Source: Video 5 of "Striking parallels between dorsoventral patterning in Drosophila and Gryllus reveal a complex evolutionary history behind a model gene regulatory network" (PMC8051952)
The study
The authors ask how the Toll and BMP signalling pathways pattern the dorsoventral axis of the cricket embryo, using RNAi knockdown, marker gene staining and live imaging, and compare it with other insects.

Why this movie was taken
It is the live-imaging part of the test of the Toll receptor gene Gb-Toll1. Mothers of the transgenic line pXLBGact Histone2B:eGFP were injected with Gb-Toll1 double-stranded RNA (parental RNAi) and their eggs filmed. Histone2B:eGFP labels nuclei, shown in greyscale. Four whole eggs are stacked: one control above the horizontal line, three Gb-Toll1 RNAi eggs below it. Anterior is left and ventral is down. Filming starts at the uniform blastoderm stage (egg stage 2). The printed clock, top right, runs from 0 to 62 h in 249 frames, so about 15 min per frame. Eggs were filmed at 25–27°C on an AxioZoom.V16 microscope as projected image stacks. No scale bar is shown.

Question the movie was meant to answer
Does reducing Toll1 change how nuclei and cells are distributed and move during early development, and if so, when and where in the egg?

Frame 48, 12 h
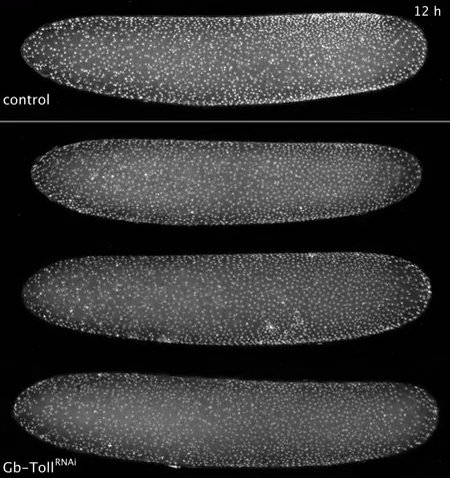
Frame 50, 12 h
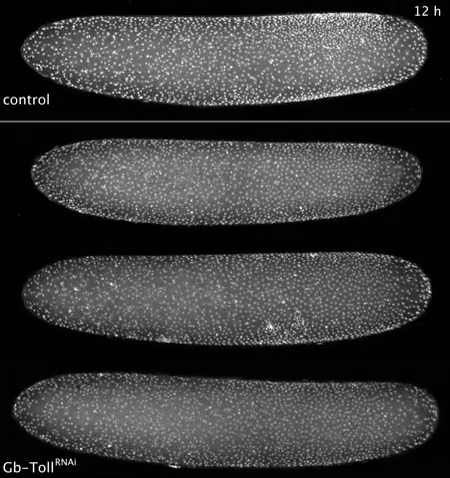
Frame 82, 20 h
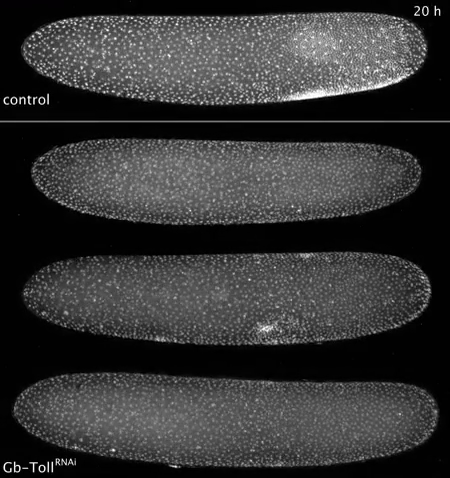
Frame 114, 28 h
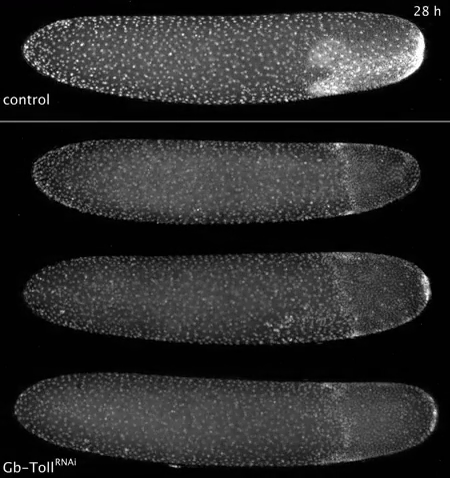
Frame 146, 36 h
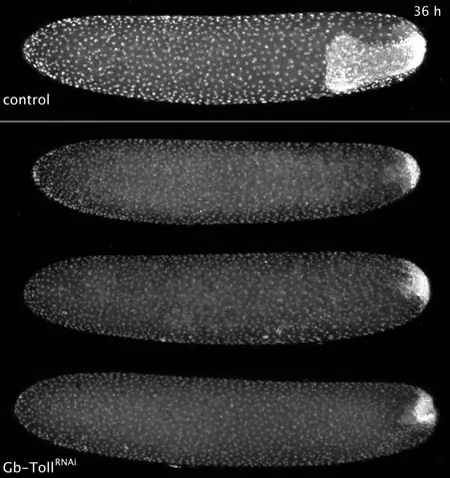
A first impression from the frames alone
The same border appears at the same level and time in both genotypes, then moves differently. Seen: knockdown sheets look uniform until about 23 h, when a ring appears roughly two thirds to 70% of the egg length from the anterior. The control's head-lobe front lies at almost the same level, and its edge sharpens at about the same time. By 30 h the upper knockdown ring is at about 85% of egg length, while the control front is still near 72%. Inference: condensation may have two separable phases, a Toll-dependent ventral gathering from about 12 h and a Toll-independent border placed by the anteroposterior system at about 23 h. The ventral embryo or its head lobes may then hold the border in place in the control, whereas a bare ring slides freely to the pole.

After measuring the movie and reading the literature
Toll-less border ring slides; control head edge lags
In all three cricket eggs with reduced Toll1, the edge between embryo and outer membrane forms a ring about two thirds along the egg and slides to the rear while the control's head edge barely moves; in one of two controls the back-side edge also slid at about the ring's speed, so loss of an anchor is possible but not needed.

In a cricket egg the future embryo and the outer membrane, the serosa, part company about two thirds of the way to the rear. The first reader saw this border arise at the same level with and without Toll1, slide only without it, and proposed that ventral tissue or head lobes normally hold it.

First, what is missing: no live serosal marker, cut or anteroposterior knockdown exists here, and my main comparison was clear in only one of two controls.

The ring is real in three of three Toll1 eggs. It moved at 1.9-2.6% of egg length per hour in 13 of 15 egg-bands. It is secure from about 25-26 h to 29-31 h, between roughly 71% and 78-87%; earlier and later positions are weak. The tracked control's head front stayed near 71% from 24 to 30 h. So the levels overlap and the motions differ. A shared birth at 23 h is not confirmed: the control step grows gradually, knockdown traces before 25 h are faint, and sampling is 30 min.

The control border also has a dorsal segment. In the Video 5 control, large sparse serosal nuclei advance along the dorsal side while the head lobe stays back. The texture step went from about 71.6% at 22-23 h to 79-80% at 26 h, 1.7-2.85% per hour depending on strip and hours fitted. Against this, the strip nearer the head lobe stalled at 73-75%, and the Video 1 control moved only 0.45-0.83% per hour before 27 h. I still prefer, at about 55%, that the ring resembles the dorsal edge extended round a dorsalised egg, since pMad and markers show dorsalised fates. That the edges are one tissue is untested.

The tether idea stays open. Against it, one tkv egg slid from about 75% to 88% between 25 and 31 h, although head markers encircle fixed tkv eggs. For it, one dpp2 egg slowed and stopped at 81-87%, and the slow control segment is the head front.

The paper already reports radially symmetric posterior condensation and the sharp serosal edge, and Figure 6 marks the ring beside the matched control. Left as new are speeds and a half-replicated dorsal comparison. Figure 9 supplement 1, a dl1 knockdown, was not opened before calls ran out. Anteroposterior placement is untested; in Oncopeltus Toll loss shifts such a marker.

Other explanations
1. First reader's tether (ventral embryo or head lobes hold the border; a bare ring slides freely). Needs a cut or removal of head tissue: not available. For: the slow segment is the head-lobe front; the control strip nearest the head lobe stalls at 73-75%; in the Video 4 dpp2 egg the border slows and stops at 81-87%. Against: 1 tkv egg (Video 3) slid from ~75% at 25 h to ~88% at 31 h, at ~2.2-2.6 %EL/h after 27 h, although in fixed tkv eggs SoxN and wg head domains extend round the egg (Fig 7). The filmed tkv egg was not stained, and it moved only ~1.1-1.2 %EL/h before 27 h. So head tissue alone is not a sufficient tether, but a ventral strut or partial anchoring remains open. 0.3. It can coexist with the preferred reading.
2. Two phases, with a discrete Toll-independent switch at ~23 h. Lateral plates absent while a border still forms (3 of 3) supports separable processes. A discrete switch is not shown: the control density step grows gradually, and the ring is secure only at 25-26 h. 0.15 for the switch.
3. Travelling front: the ring passes through nuclei rather than moving as a sheet edge. Kymographs suggest it; nuclei beside the ring peaked at 0.5-1.0 %EL/h against ~2.4 for the ring. But the same test on the tkv movie gave 0-0.5, and 30-min sampling is too coarse. Unresolved, 0.2.
4. Artefact (drift, brightness, debris): three eggs, several bands, stable poles. 0.03.
5. Chance agreement of level and hour: 0.4 for the hour, since one control was tracked and the second is 3-4 h later.

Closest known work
Nearest: PMC8051952 (source, opened). Same movie, ring and radial posterior condensation, and the dorsalised reading. Left as new: speeds, and a dorsal-edge comparison clear in 1 of 2 controls.
PMC7645651 (opened, passages): Tribolium serosa spreads over the posterior pole without division, a myosin cable lines its border, and dorsal and ventral regions behave differently. Same: regional differences within one spreading tissue. Differs: beetle, normal Toll.
PMC6047830 (opened, passages): Tribolium condensation with serosa spreading; no Toll knockdown in the passages read.
PMC4423117 (opened, passages): in Oncopeltus, Toll1 or dl1 knockdown gives DV-symmetric expression and shifts the posterior msh border from ~60% to ~80% EL (0% posterior). Differs, and warns against assuming AP level is always Toll-independent.
PMC9259616 (not opened, abstract only): earlier nuclear dynamics in the cricket.

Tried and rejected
Unconstrained ridge tracking: captured by the bright pole or fixed spots in many bands; replaced by the corridor tracker, whose sloping corridor is itself a limitation.
Nuclear counts anterior of the ring: ~3-5 per %EL in all eggs, insensitive in the control too; they show no clear thinning of the serosa, but a failed counter cannot count as evidence.
Patch-correlation speeds: low in the tkv egg as well, so not used for a travelling front.
Texture threshold in knockdown eggs: noisy, not used. Control dorsal texture after 27 h: step too weak; readings fall back to ~71-75% and were not used.
tkv ridge: ventral band jumps 78 to 88.75% within an hour (29-30 h), a tracking error.
Searches found no cricket border kinetics. Not run, no calls left: Fig 9 supplement 1, Video 1 dpp2 border speed, ring speed with a flat corridor.

